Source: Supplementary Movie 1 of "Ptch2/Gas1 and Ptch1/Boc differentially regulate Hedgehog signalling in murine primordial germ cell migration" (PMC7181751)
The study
The authors ask whether and how Hedgehog signalling acts on primordial germ cells (PGCs, the precursors of eggs and sperm) in the mouse embryo. They film living slices treated with drugs that activate or block the pathway, and compare them with controls.

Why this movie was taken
It is the solvent control (40 µM dimethyl formamide, DMF, no active drug) for the slice-culture drug series. A transverse slice of an E10.5 Stella-GFP embryo, from the region of the genital ridges, is cultured on an insert and imaged by confocal time-lapse. Green is GFP, marking PGCs; the grey image appears to be transmitted light showing the tissue. Single panel, no labels, clock or scale bar. The paper's figure of such slices labels neural tube, aorta and hindgut, but nothing is marked here. Z-stacks were taken every 15 min; the analysed imaging lasted about 10 h, which fits the 40 frames. Tissue can grow or shift during culture.

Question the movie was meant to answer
Without any Hedgehog drug, do the PGCs change position within the slice, and if so how far, how fast and in what direction?

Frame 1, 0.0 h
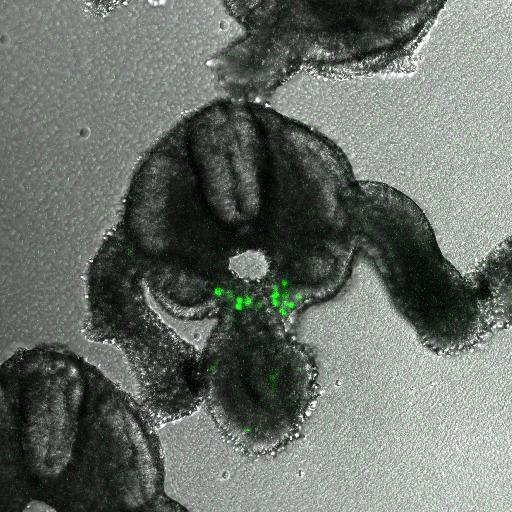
This slice catches primordial germ cells (PGCs) near the end of their journey from gut to gonad. In the mouse, PGCs leave the hindgut at about E9.5, crawl through its mesentery into the dorsal body wall, then split left and right into the genital ridges. Earlier work shows that they crawl actively and depend on somatic cues such as KIT ligand and CXCL12. Hedgehog ligands come from midline sources, including notochord, floor plate and gut endoderm; whether they influence PGCs, directly or through the surrounding somatic cells, is the study's question. With solvent alone, this slice should show the movement the tissue supports by itself.

The anatomy is well preserved: the neural tube lies dorsally, the open lumen beneath it is probably the dorsal aorta, and the ventral lobe on a narrow stalk is probably hindgut on its mesentery. Roughly a dozen or more Stella-GFP PGCs have already reached the root of the mesentery, forming two loose groups either side of the midline, just below the aorta. They sit at the medial edge of rounded bulges that are probably the urogenital ridges, whose lateral parts hold no obvious PGCs. The weak, scattered signal in the gut lobe could be stragglers, debris or autofluorescence. One frame cannot show whether any cell is moving.

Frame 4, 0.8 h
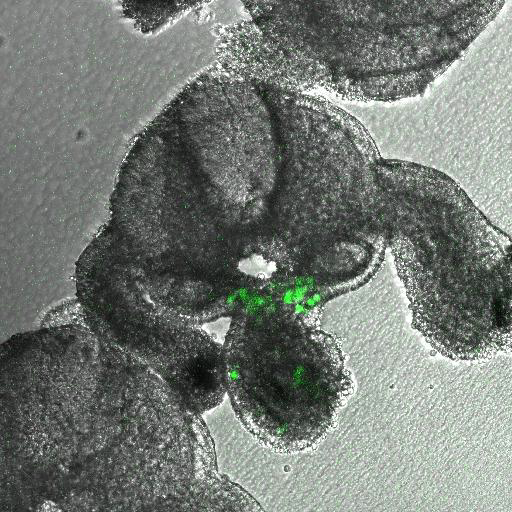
The slice is settling and spreading on its insert, and this tissue movement accounts for most of the PGC displacement so far. Spreading is slight in the first 15 minutes, then quickens: the trunk becomes roughly a sixth wider, the neural tube broadens until its slit-like lumen is lost from view, and the aortic lumen flattens. Tissue that was almost opaque now transmits more light, as expected if it is thinning; neighbouring slices spread too. Relaxation of cut tissue and adhesion to the membrane are likely causes, rather than growth, which would be slower.

Both PGC groups shift with the mesentery and gut but stay below the aorta, at the medial edges of the ridges, so there is no clear directed migration yet. The right-hand group (as viewed) gains GFP signal, chiefly from dimmer cells on its dorsal side, while the sharp cells of the left-hand group dim and blur. Such opposite changes fit a slice settling unevenly through the imaged depth; division or new arrivals are not demonstrated. The spot at the gut margin is now bright and cell-sized, making a straggling PGC more plausible than autofluorescence.

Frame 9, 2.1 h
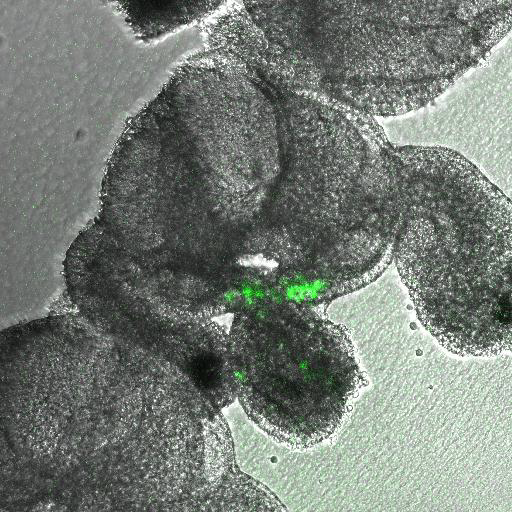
The slice is still flattening, though more slowly, and the PGCs regroup without entering the ridges. The right-hand group (as viewed) changes from separate bright cells into a compact band along the coelomic side of the ridge's medial edge: its most ventral cells draw dorsally and its outer end extends slightly laterally. That could reflect short-range crawling or PGC–PGC adhesion, but the mesentery's angle beside it shifts by a similar amount and the aorta collapses toward a slit, so tissue compression could rearrange the cells just as well. Overlap in depth may also make them look more tightly packed.

The other group barely moves relative to the aorta, so there is no shared lateral advance, and both lateral ridges remain free of obvious PGCs. In the gut, the marginal spot dims and is carried along with the gut wall, and the most ventral spot is lost; loss from the imaged depth, bleaching or cell death could each explain the fading. The central spot instead stays bright and shifts dorsally by about one cell diameter. The gut is still expanding, so this need not be crawling toward the mesentery.

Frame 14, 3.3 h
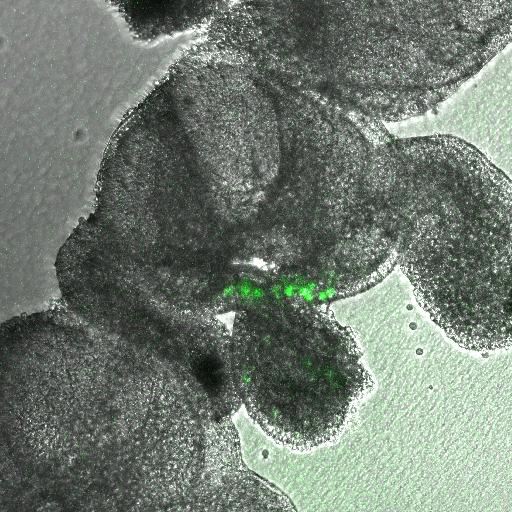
The PGC band on the right-hand side loosens again, and its outer cells shift laterally along the coelomic side of the ridge. Cells at that end become separately visible by about 2.6 h, and most of the outward shift is over by about 2.8 h. The band's outer edge moves slightly farther than the neighbouring mesentery angle, a net gain of no more than about one PGC diameter. Short-range crawling is therefore plausible, although uneven stretching or cells changing depth could produce the same small difference. The loosening weakens the earlier suggestion that lasting PGC–PGC adhesion had compacted the band.

The opposite group hardly advances, and both lateral ridges still lack obvious PGCs, so the untreated tissue is not supporting rapid colonisation of the ridges. Flattening continues weakly, with slight widening of the body wall and further narrowing of the aortic slit. In the gut, the central spot fades while the marginal spot moves with the gut wall, again without progress up the mesentery.

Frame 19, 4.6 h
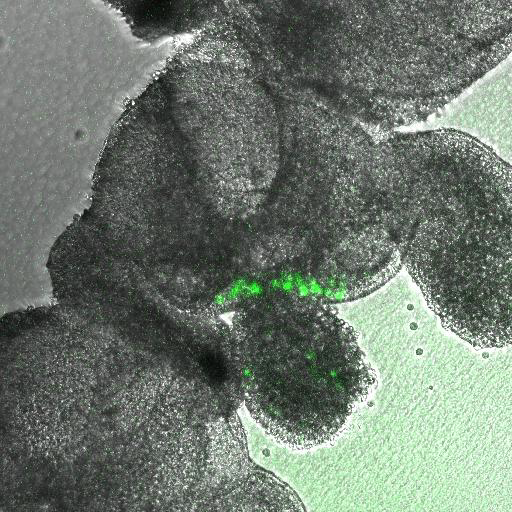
The PGCs now spread outward in both directions: the end cells of each group shift laterally while the midline gap hardly changes. On the right-hand side the outer end gains roughly one cell diameter, but the mesentery angle beside it moves about as far, so tissue spreading could carry these cells. The opposite group is more telling: its outermost cell separates laterally and ventrally, mainly after about 4.1 h, while the nearby mesentery angle stays almost still. Short-range crawling along the coelomic side of the ridge is plausible there, though a cell changing depth could mimic it. This group had hardly advanced until now.

The inner cells rise dorsally, bending the band into a shallow arch as the gut root moves up and the aortic slit closes, so that part is probably tissue deformation. The lateral ridges still hold no obvious PGCs. Two spots within the gut sharpen again, which makes depth changes likelier than death or bleaching for their earlier fading. The central one reappears about one cell diameter further dorsal, more than the gut tissue around it seems to move. Crawling toward the mesentery is possible, although the spot was too dim in between to be sure it is the same cell.

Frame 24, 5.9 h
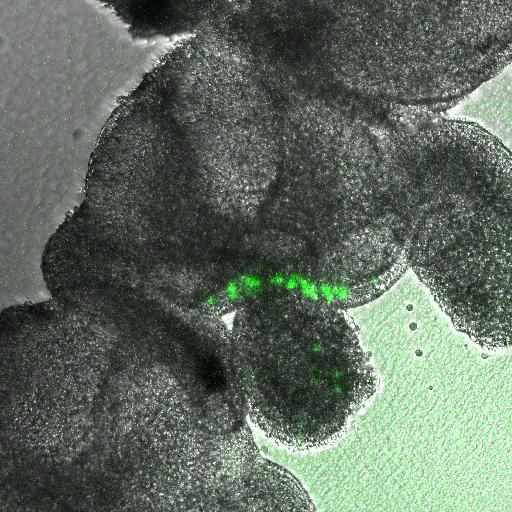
The outermost PGC of the left-hand group (as viewed) keeps moving away from its neighbours, the best evidence so far for active migration among the cells at the mesentery root. It shifts laterally by roughly one cell diameter, mostly between about 5.1 and 5.6 h, opening a clear gap behind it, while the next PGC and the mesentery angle stay almost still. Moving alone along the coelomic side of the ridge fits slow crawling better than uniform spreading, although it also dims, so a depth change or a differently focused cell remains possible.

The right-hand PGCs settle into a tighter row as dim cells dorsal to its outer end are lost from view. Its outer end advances no farther than the adjacent mesentery angle, so tissue stretching can account for it. The midline gap persists. A faint GFP spot farther out, just beneath the right-hand coelomic epithelium, could be a deeper PGC but is too dim to identify.

The central gut spot continues dorsally by rather less than a cell diameter while the gut tissue around it hardly moves. This strengthens the case for a straggler slowly approaching the mesentery, though a change in depth remains possible; the marginal spot fades again.

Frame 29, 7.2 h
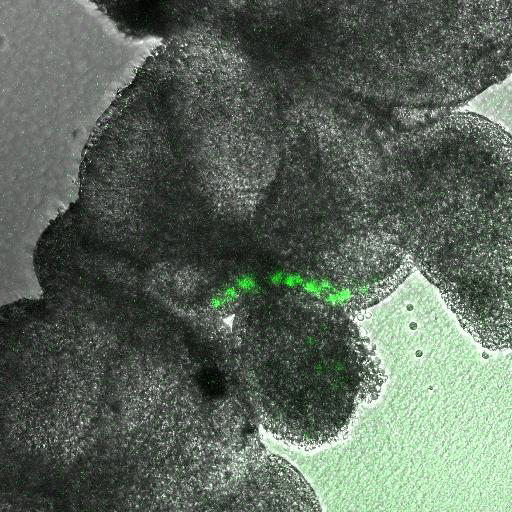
The outermost PGC of the left-hand group stops advancing and falls back, so its earlier excursion was not sustained outward migration. It closes most of its gap, moving toward the midline by rather less than a cell diameter, mainly before about 6.7 h, while the mesentery angle barely moves. The cell also brightens, so a change in depth could contribute; if it is crawling, it lacks persistence.

On the right, the main row's end hardly moves, but a dim PGC separates from it at about 6.2 h. By 7.2 h it lies roughly one and a half cell diameters farther lateral, just beneath the coelomic epithelium, with a gap behind it. The lateral coelomic angle moves only about half a diameter in that time, so stretching alone does not easily explain the separation. Short-range crawling is plausible, although it brightens as it goes and could be rising into view. The fainter signal beyond it stays in place.

The central gut spot rises by about another cell diameter until about 6.7 h, then stops just short of the mesentery root and fades. The other gut spots grow diffuse. Rounded cells accumulate at the gut surface, suggesting shedding or local damage in culture.

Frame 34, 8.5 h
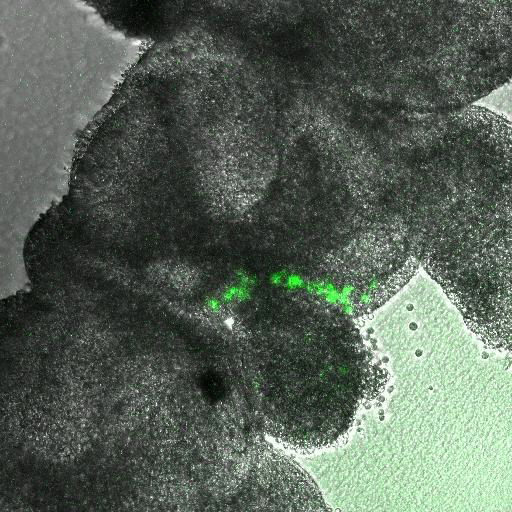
One or two probable PGCs now stand clear of the right-hand row, just beneath the coelomic epithelium and about two-thirds of the way from the midline to the lateral coelomic angle. The inner one holds the lateral position it had reached by 7.2 h and drifts ventrally by about a cell diameter, so its separation from the row does not continue outward. The outer one lies close to where faint GFP was already present, which suggests a deeper cell coming into view rather than a new arrival. Their signal strengthens gradually, and both now sit under the middle of the ridge; its lateral part still shows none.

The row's outer end advances little, but a bright signal extends ventrally from it by about 7.7 h while cells nearer the midline thin out. Short-range crawling or a change in depth could do this. The left-hand end cell separates slightly again, by much less than a cell diameter, as the body wall spreads further on both sides. The central gut spot has nearly faded and no longer moves up, while more rounded cells detach from the gut surface, so some tissue is deteriorating in culture.

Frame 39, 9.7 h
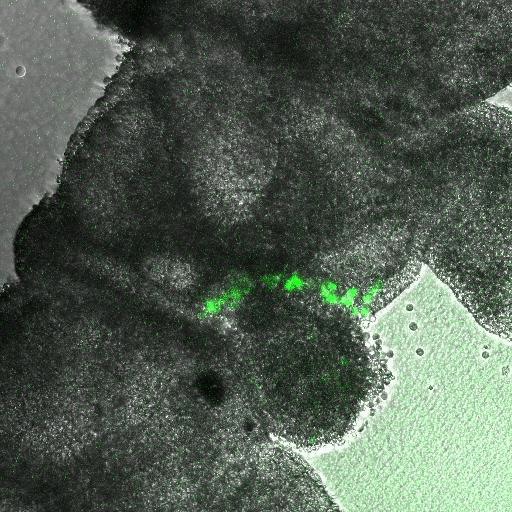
The PGCs end the movie more spread out, mostly along the coelomic side of the ridges. In the right-hand row, cells just lateral to the brightest inner PGC dim by about 9.2 h, opening a gap, while the most ventral signal resolves into probably two cells and shifts laterally by about one cell diameter. It nearly joins the PGCs beneath the coelomic epithelium. The adjacent mesentery angle moves almost as far, so stretching and depth changes explain most of this, though short-range crawling could contribute.

The left-hand group's end cell gains only a fraction of a diameter. Its neighbours brighten to close the gap, and a faint lateral extension appears by 9.5 h, which could be a protrusion or a deeper cell.

Across nearly 10 h, this control shows short shifts of about one to two cell diameters, some reversed, superimposed on tissue spreading. The left-hand PGCs remain medial, but the right-hand band now reaches under the middle of its ridge, having moved laterally together with the mesentery angle. The central gut spot's earlier rise toward the mesentery stopped well before the end. How much of the outward movement is crawling cannot be settled without correcting individual tracks for tissue motion.

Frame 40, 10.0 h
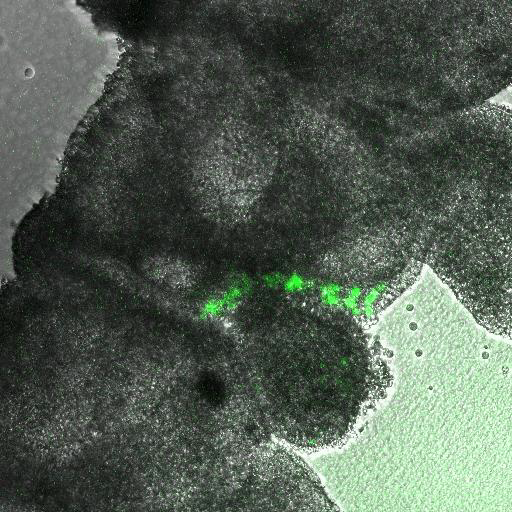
The PGCs largely hold their positions over this last quarter hour, as expected if any crawling is slow and local. The clearest change is at the outer end of the right-hand row, where the two ventral cells draw slightly apart: the inner one stays with the row, while the outer one now lines up with the PGCs beneath the coelomic epithelium. Those subepithelial cells shift laterally by a third to three-quarters of a cell diameter while the bright inner PGC stays still. Continued stretching, a small depth change or crawling could each explain so small a shift, and one interval cannot establish a direction.

The left-hand group's lateral extension persists without lengthening, so it gives no support for an advancing protrusion. The remaining gut spots stay in place, and rounded cells still crowd the gut surface. The control therefore ends with its left-hand PGCs medial and its right-hand band reaching under the middle of the ridge, while the outer part of both ridges shows no obvious PGCs.

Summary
Mouse PGCs leave the hindgut, cross its mesentery and enter the paired genital ridges; earlier work shows that they crawl, guided by somatic cues such as KIT ligand and CXCL12 (PMC12409985). At 0 h most labelled PGCs have already reached the mesentery root, in two groups below the probable aorta.

Over the first 2 h the slice flattens and widens, carrying the PGCs with it. From about 2 to 6 h the loose groups become a shallow arch along the coelomic side of the ridges as the aortic lumen closes. The left-hand end cell (as viewed) separates at 4.1–5.6 h, falls back by 7.2 h, then regains ground. On the right, a dim PGC leaves the row's end at 6.2–7.2 h and then holds its lateral position beneath the coelomic epithelium, beside fainter GFP that was already there and is more likely a deeper cell coming into view. One gut spot rises toward the mesentery until about 6.7 h, then stops and fades. By 10 h the whole band spans about twice its original width and its right-hand end lies under the middle of the ridge, but the lateral parts of the ridges lack obvious PGCs.

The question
Partly answered. PGCs do change position without a Hedgehog drug, mainly outward and, for inner cells, dorsally. Between 0 and 10 h the right-hand group's outer end shifts by several cell diameters, from about two-fifths to two-thirds of the way from the midline to the lateral coelomic angle. The mesentery angle moves about as far, so stretching may explain most of it; but after 0.8 h both move several diameters farther than the mesonephric swelling above them, so sliding of the gut root or PGC crawling could contribute. The left-hand end gains roughly one to two diameters on its mesentery angle between 2.1 and 10 h, with a reversal; if PGCs are 10–15 µm wide, that is only a few micrometres per hour. Single cells move faster in bursts: the dim right-hand PGC covers about one and a half diameters in an hour, though a change of depth could mimic this. Without a scale bar or tissue-corrected 3D tracks, intrinsic speed remains unmeasured.

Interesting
1. PGCs line up as a thin band along the coelomic side of the ridges (5.9–10 h). They may favour tissue near the coelomic epithelium, where gonadal somatic cells arise; fixed E10.5 embryos also have PGCs in the mesenchyme beneath it (PMC3652777). The arrangement is clear, the preference uncertain, because flattening could create it. Laminin and GATA4 staining of fixed slices and uncultured embryos would test this.

2. One gut spot rises by about two cell diameters between 3.8 and 6.7 h, more than the surrounding gut tissue, then stops below the mesentery root and fades; the others flicker with little advance. It may be a motile straggler that stalls or dies: in similar slices, PGCs left in gut and mesentery tended to disintegrate during filming (PMC10387110). PGC identity and continuity through its dim phase are only moderately certain. A second germ-cell marker, cleaved caspase-3 and full z-stack tracking would help.

3. Rounded cells accumulate at the gut surface, especially from 7.2 h, as the slice spreads. This suggests shedding or damage that could weaken local guidance cues. The accumulation is clear, but its cause and any effect on PGCs are unknown. Live death dyes and DMF-free slices, compared with PGC tracks, would separate solvent from culture effects.

